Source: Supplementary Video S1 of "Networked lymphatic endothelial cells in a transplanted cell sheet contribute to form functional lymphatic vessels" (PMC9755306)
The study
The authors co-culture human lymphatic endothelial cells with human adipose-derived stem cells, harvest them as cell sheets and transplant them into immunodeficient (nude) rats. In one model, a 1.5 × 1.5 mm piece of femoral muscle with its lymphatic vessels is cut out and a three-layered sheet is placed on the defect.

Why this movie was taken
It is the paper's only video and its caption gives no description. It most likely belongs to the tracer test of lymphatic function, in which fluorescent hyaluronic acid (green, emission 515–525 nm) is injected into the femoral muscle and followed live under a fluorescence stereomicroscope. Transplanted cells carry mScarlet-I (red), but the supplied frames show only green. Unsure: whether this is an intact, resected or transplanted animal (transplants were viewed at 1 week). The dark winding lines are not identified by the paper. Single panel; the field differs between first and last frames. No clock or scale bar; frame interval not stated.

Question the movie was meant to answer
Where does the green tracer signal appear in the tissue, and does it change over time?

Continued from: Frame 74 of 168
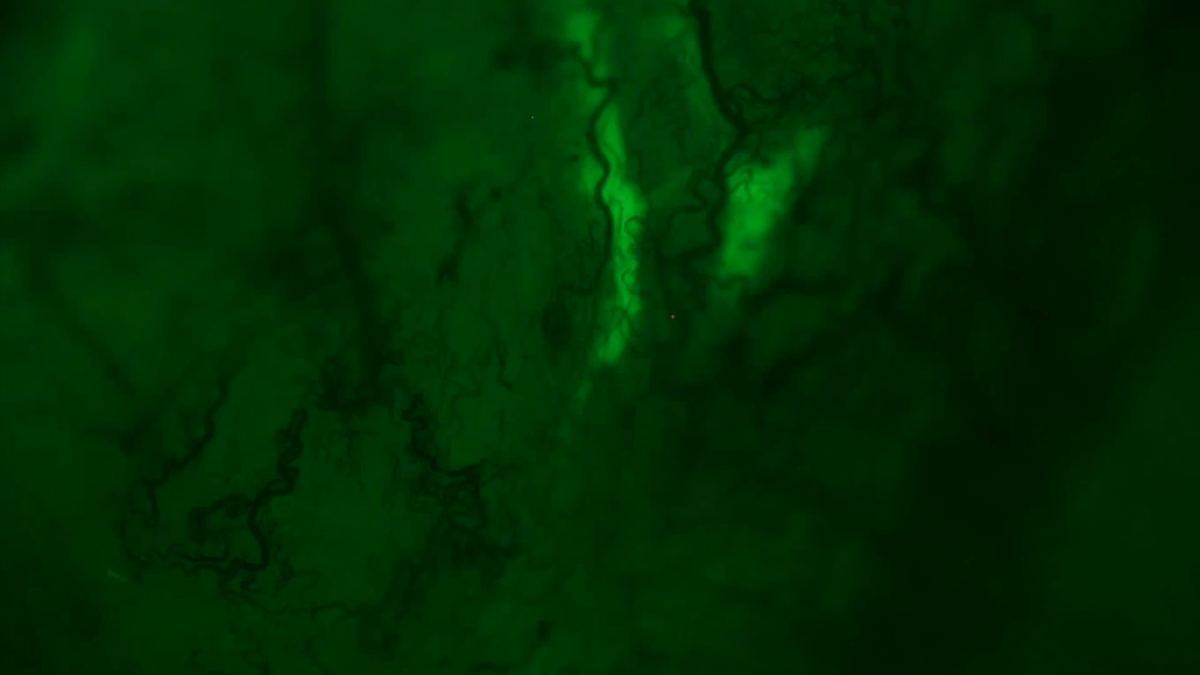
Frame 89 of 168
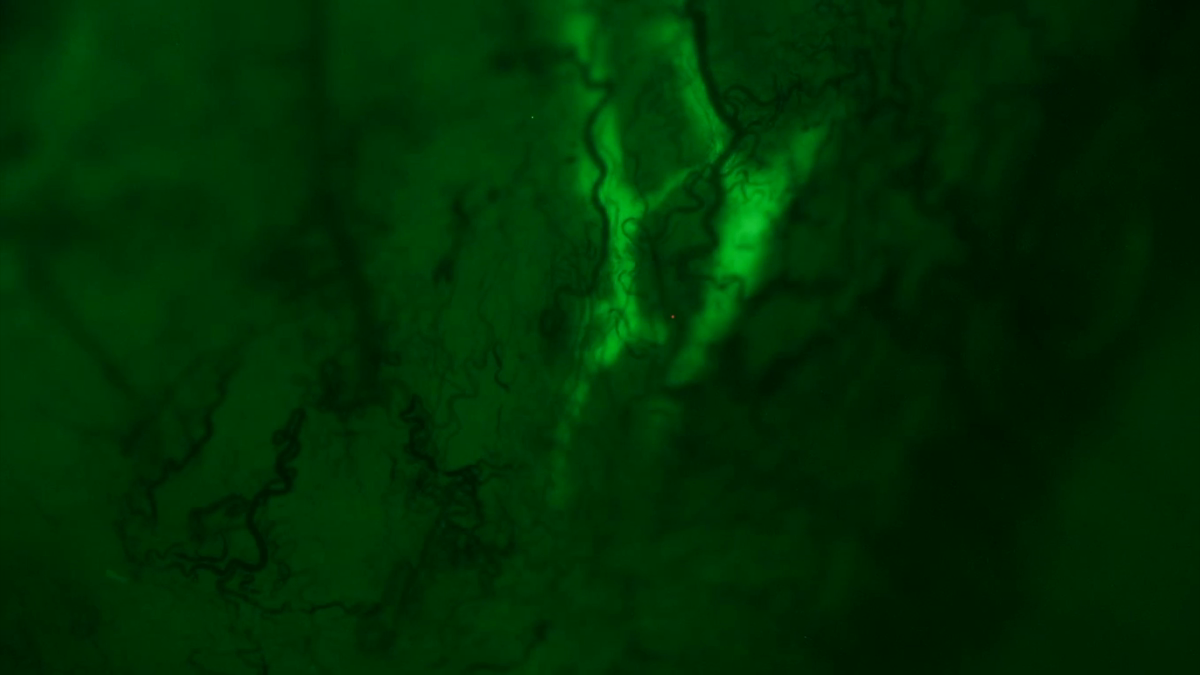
A fourth push sends tracer through the whole linked path, more gradually than the third. The sideways limb relights first, starting at the fork and reaching the larger dark vessel a step later. Then the wedge's long narrow tail past a crossing dark vessel and the streak along the larger dark vessel strengthen together, until the streak meets the limb. The straight limb brightens at its end, with its isolated patch now part of a continuous beaded trail. The surrounding muscle hardly brightens, and an equally sharp view before the push showed a dim limb, so neither more light nor focus explains this.

The limb's refilling shows that it stayed open, and its spread from the fork toward the vessel suggests tracer moving outward along it to help supply the wedge, with the streak as a probable second feed. Two roughly parallel routes joined by a crosspiece could be connected lymphatics running beside blood vessels, or linked clefts along them.

A short spur leaves the lower main channel toward the wedge's tail, and a faint patch appears beyond that tail. The spur's ragged edge favours seepage between muscle bundles, at least locally. No wall contraction is visible.

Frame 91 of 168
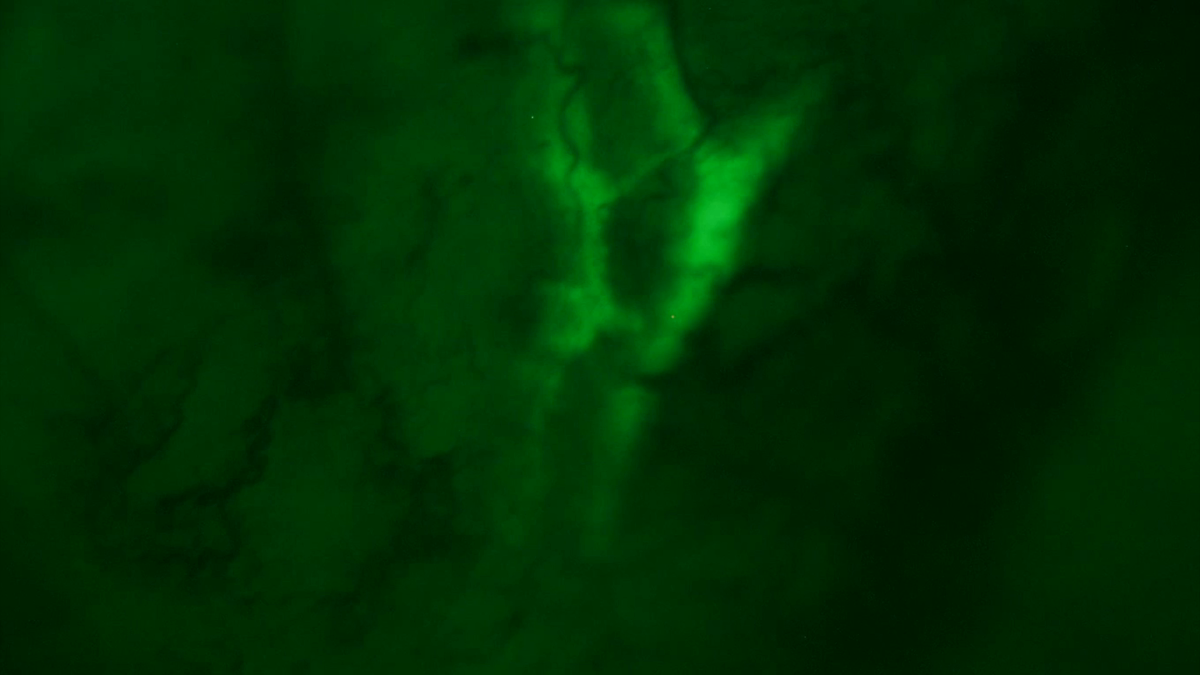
Tracer has moved further past the wedge's tail. The faint patch there is now a long band in line with the tail, separated from it only by a dark strip, probably a vessel or tissue fold crossing above. Nothing moves at first, then everything changes in one step as the view shifts and the superficial vessel loops blur away. The sideways limb stays a fine line, so the focus has probably moved deeper. That alone does not explain the band: a view almost as soft a few frames earlier showed only a faint patch in the same place, and the wedge's tail brightens in the same step. Most of the gain is therefore likely to be flow, though recording omitted at the shift cannot be excluded.

The straight limb's trail fades into a diffuse smear of about the same average brightness, so it has blurred and not cleared. The spur from the main channel now nearly meets the wedge's tail, almost encircling an island of dark muscle. A second cross-link is possible, but blur could narrow the gap. The wedge remains broad and straight-flanked without the overlying vessels, which favours a space between muscle bundles for that part, while the narrow limb could still be a lymphatic.

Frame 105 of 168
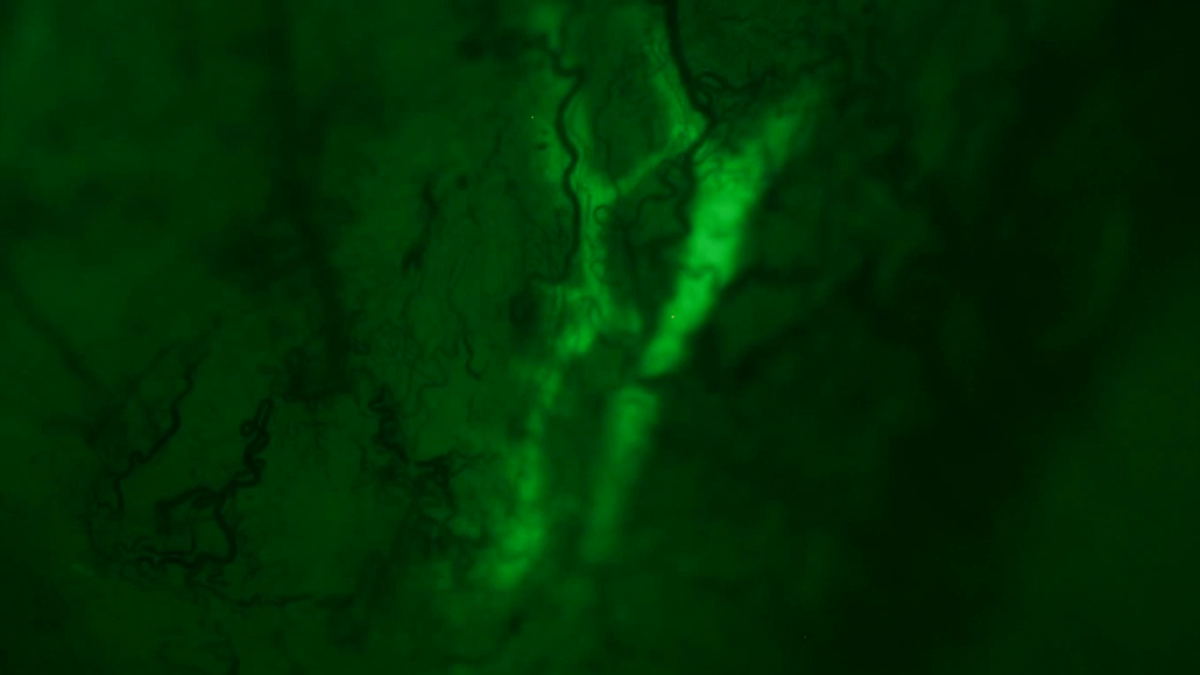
Tracer makes a fifth push, mainly down the straight-ahead limb. Its faint smear becomes a chain of bright patches ending in a broad, soft front beside the tangle of presumed blood vessels. Most of this gain comes early and quickly, while the view is still blurred, so the later refocus cannot have created it. The band past the wedge's tail strengthens more modestly, and the wedge's body barely changes.

The main channel upstream of the fork moves the other way. Once the vessels are sharp again, it stands only about half as far above the muscle as in the last sharp view before the blur, and the streak beside the larger dark vessel is also dimmer, while the muscle is unchanged. Tracer has probably moved forward into the far ends of the path faster than new tracer arrived.

Sharper focus shows a dark gap between the spur and the wedge's tail, so blur did exaggerate the closeness I reported, and a second cross-link is less likely. The straight limb's ragged, widening end suggests seepage between muscle bundles, while the smooth, narrow band could still be a lymphatic. The presumed blood vessels remain unfilled, and no wall contraction is visible.

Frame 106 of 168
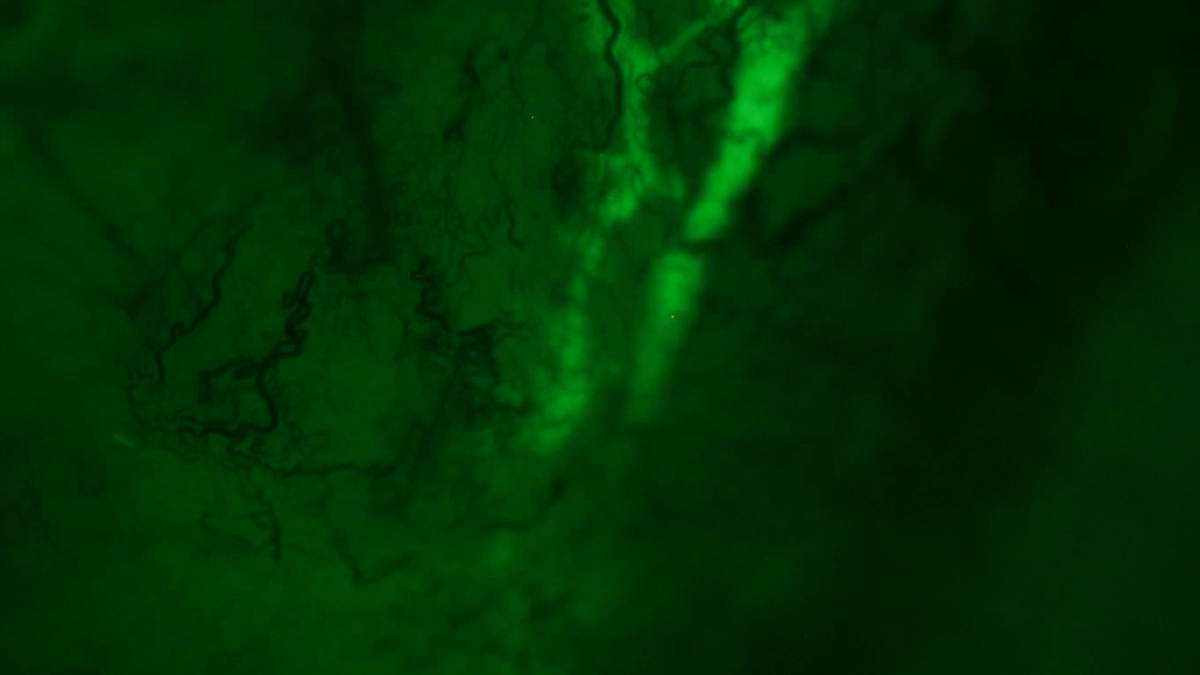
The tracer's leading ends do not advance in this step. The straight limb's soft front stays beside the tangle of presumed blood vessels, and the band past the wedge's tail keeps its length, while tracer and muscle shift together as the view moves further along the thigh.

The band does brighten slightly, whereas the straight limb's end does not. More tracer may therefore be passing into the band from the wedge, filling it without lengthening it, but one step with a moved field and possibly uneven light cannot establish that. The dark strip between wedge and band stays in place; if filling is real, the strip is not a complete block.

The newly exposed muscle beyond the straight limb holds only faint, scattered patches and no bright channel. They lie roughly in line with the limb, so a little tracer may have seeped ahead between muscle bundles, though autofluorescence would look similar. They were outside the previous view, so they do not show new movement.

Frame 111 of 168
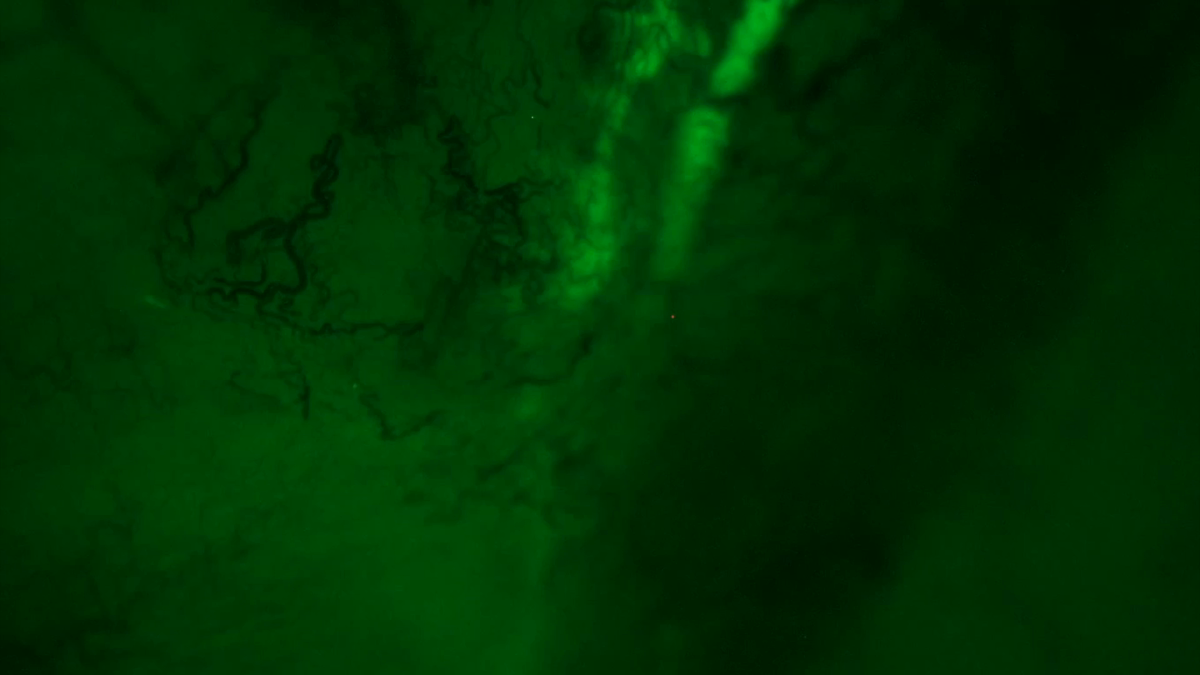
The tracer has stalled, with no sixth push. The straight limb still ends beside the tangle of presumed blood vessels, and the band past the wedge keeps its length and tapered end when the whole thigh shifts in the last step. The band gains no further brightness, so the filling I suggested did not visibly continue. Flow has probably paused, or both routes now meet more resistance.

When focus briefly drops below the superficial vessels, the straight limb becomes a smoother, continuous strand, then turns patchy again as the vessels sharpen. Overlying vessels therefore cause much of its raggedness, and I gave that too much weight as evidence of seepage; blur also smooths edges, so a lymphatic is not proven. The dark strip between wedge and band also softens in that view, fitting a structure crossing above.

The muscle ahead shows a broad glow broken by fine dark lines, which autofluorescence explains. Within it, one small patch and a faint streak further on lie in line with the straight limb, beyond a crossing vessel. The patch keeps its place in the soft and the sharp view, so sparse or deeper tracer already lies there more probably than chance autofluorescence; it does not visibly grow.

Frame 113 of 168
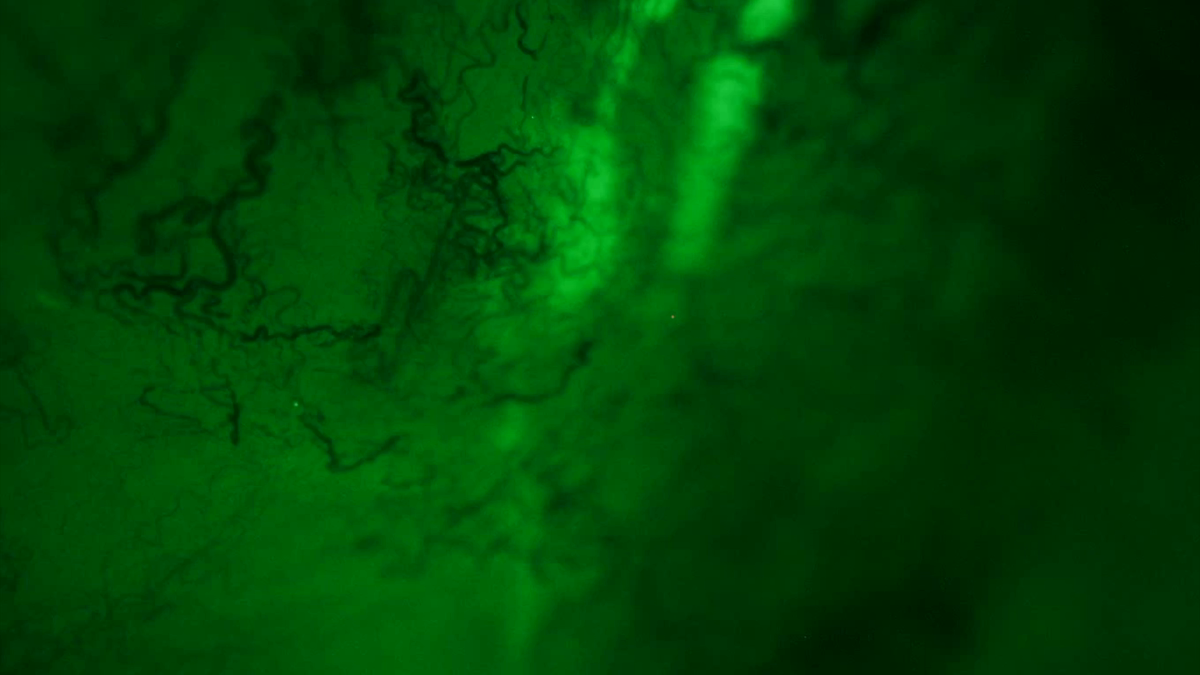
Tracer has not measurably advanced: the straight limb and the band past the wedge keep their ends relative to nearby vessels. After a still pair of frames, the view enlarges by about a quarter in one step, and vessel spacing and band length grow by the same factor. The muscle brightens too, by roughly 40 per cent, as higher zoom or exposure would cause, so overall brightness is not evidence of a sixth push.

Within that shared rise, the far half of the band gains more than its near half, but the unfilled muscle just past its end gains as much as that far half. Uneven light is therefore enough to explain it, and tracer need not have evened out along the band.

The patches ahead of the straight limb now stand out as a weak, broken trail leading away from its tip and out of view. They occupy the same tissue and brighten about as much as nearby muscle, so this is not new travel; the clearer view strengthens the case that they are sparse or deeper tracer. Fine, sharp vessel loops crossing the soft limb again place its tracer beneath them.

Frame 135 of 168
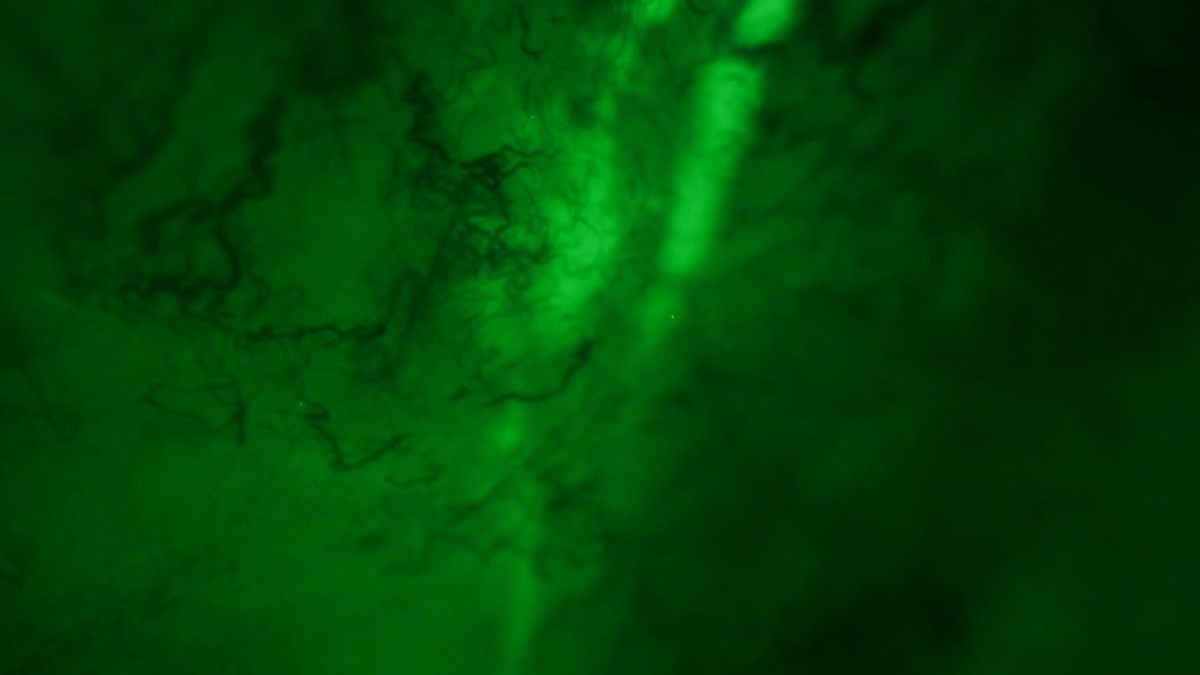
Both routes take up tracer again, in a sixth and slower push. The band's far half brightens first until it matches its near half, so tracer evens out along the band. Tracer then appears beyond its blunt end as a tapering segment, faint at first and distinct only in the last part of the interval. A deeper focus sharpens the band, but an earlier view with the superficial vessels even more blurred showed almost nothing there, so focus alone cannot explain the gain.

A narrow, dimmer gap separates the new segment from the band. Filling up to a boundary and then beyond it would fit a lymphatic segment ending at a valve, but a fibrous partition between muscle bundles or a crossing structure would look similar. The band's near half neither narrows nor empties as the segment fills, so pressure from upstream is a likelier drive than visible wall pumping.

The straight limb's front also fills, gradually and mostly at its leading edge, while muscle away from the tracer keeps its brightness. The softer focus adds to this, but the edge goes on brightening between views of similar sharpness. Its farther patches stay in place and become only slightly brighter.

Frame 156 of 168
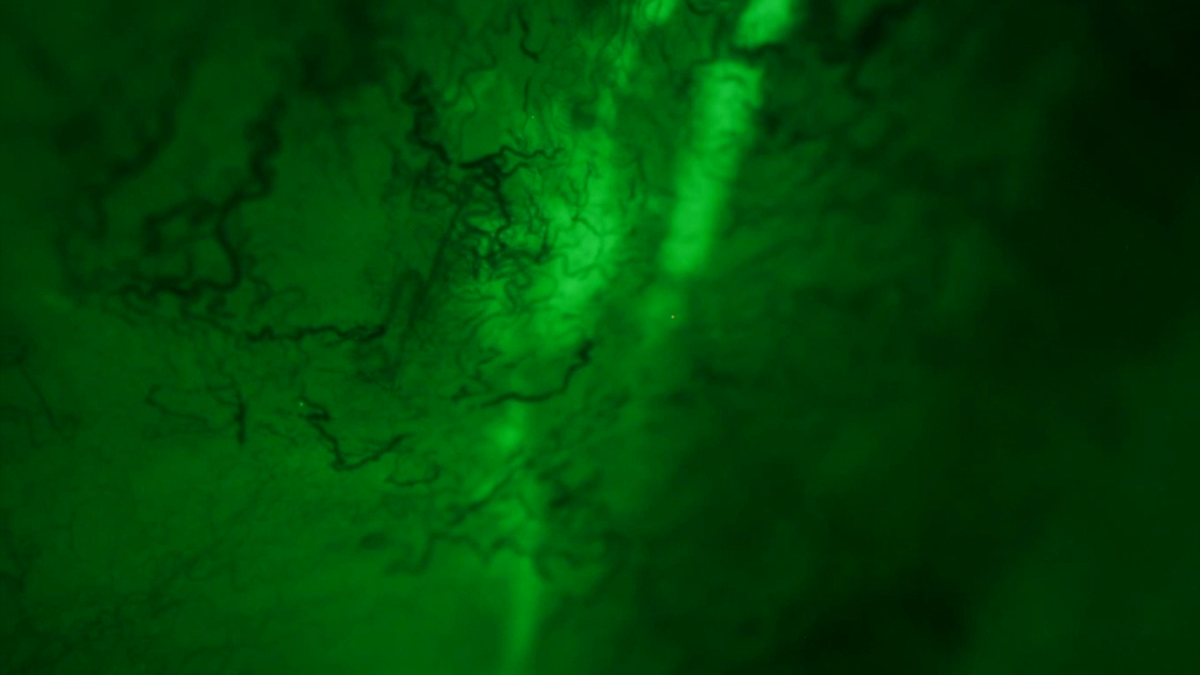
Tracer goes on filling the straight route slowly, then stalls. The front beside the vessel tangle brightens a little more, and the broken trail ahead of it gains along its whole visible length, from the patch past the crossing vessel to where it leaves the view. The gain comes early in the interval and can be seen between two views of equal sharpness, while the muscle alongside does not brighten, so neither focus nor light explains it. The trail already ran out of view, so whether its end advances cannot be told. In the last part of the interval it stops changing. The band beside it keeps its blunt end and brightness, so this late uptake favours the straight route.

The short segment beyond the band is clearest when focus sits deeper and fades somewhat as the superficial vessels sharpen, so that dimming need not be clearance. Even in the sharp view it is well above its level before the sixth push, which confirms that tracer did pass the band's end. The gap before this segment stays in place at both focal depths, which makes a superficial crossing vessel less likely and leaves a valve or a fibrous partition between muscle bundles.

Fine, looping vessels, probably small blood vessels, now form a dense dark mesh over the straight limb's front. Tracer still lies beneath them without visibly filling them, and no wall contraction appears.

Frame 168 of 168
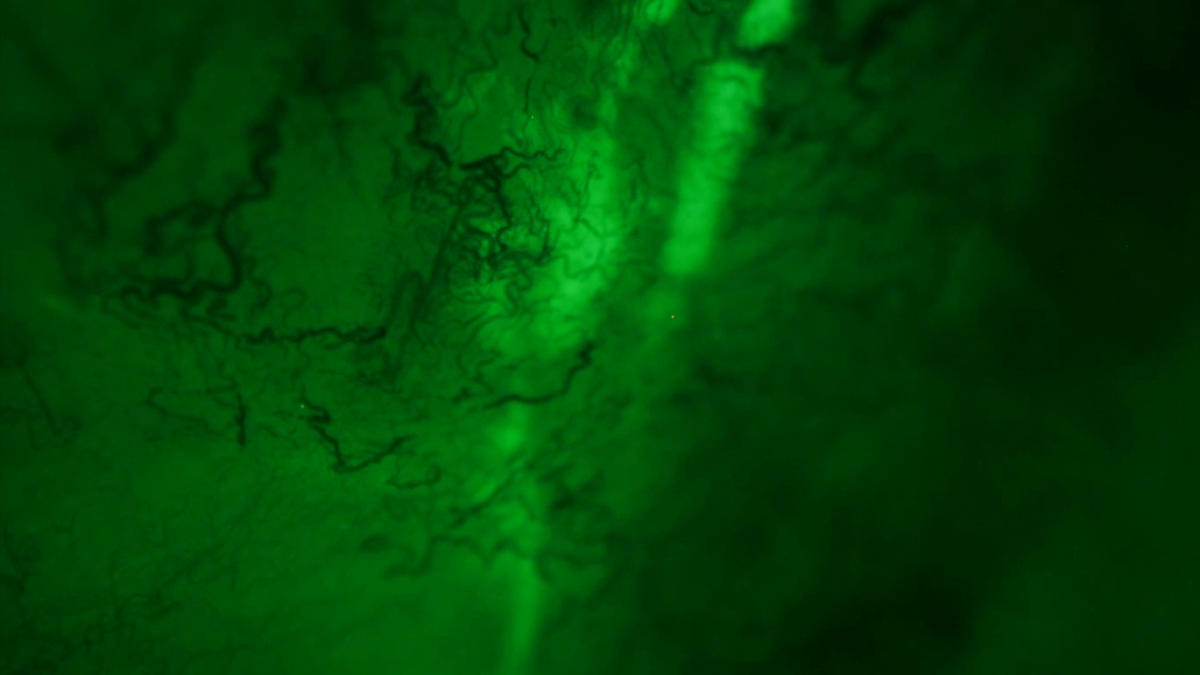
The tracer stays where the last filling left it, and the recording ends with both routes filled. Focus and field barely change here, so this stall is more trustworthy than earlier ones: the band keeps its blunt end, and the straight limb's front and trail of patches neither lengthen nor empty. The one change is in the dim segment beyond the band, which slowly loses roughly a quarter of the brightness it had gained, as does the gap before it. Some tracer may be spreading or moving on from there, but the superficial vessels also sharpen slightly, so this is too small to count as drainage. Earlier pauses ended in new pushes, so this one need not mean a permanent block.

The band's edge also stays sharp without a growing halo, so a vessel wall or fascial boundary is probably holding the polymer while the driving pressure is low. Across the movie, tracer travelled mostly in bursts along confined, linked paths beneath unfilled presumed blood vessels. That shows open routes through this muscle, but without visible wall contraction or identified valves it does not prove lymphatic drainage or reveal whether a graft contributed.

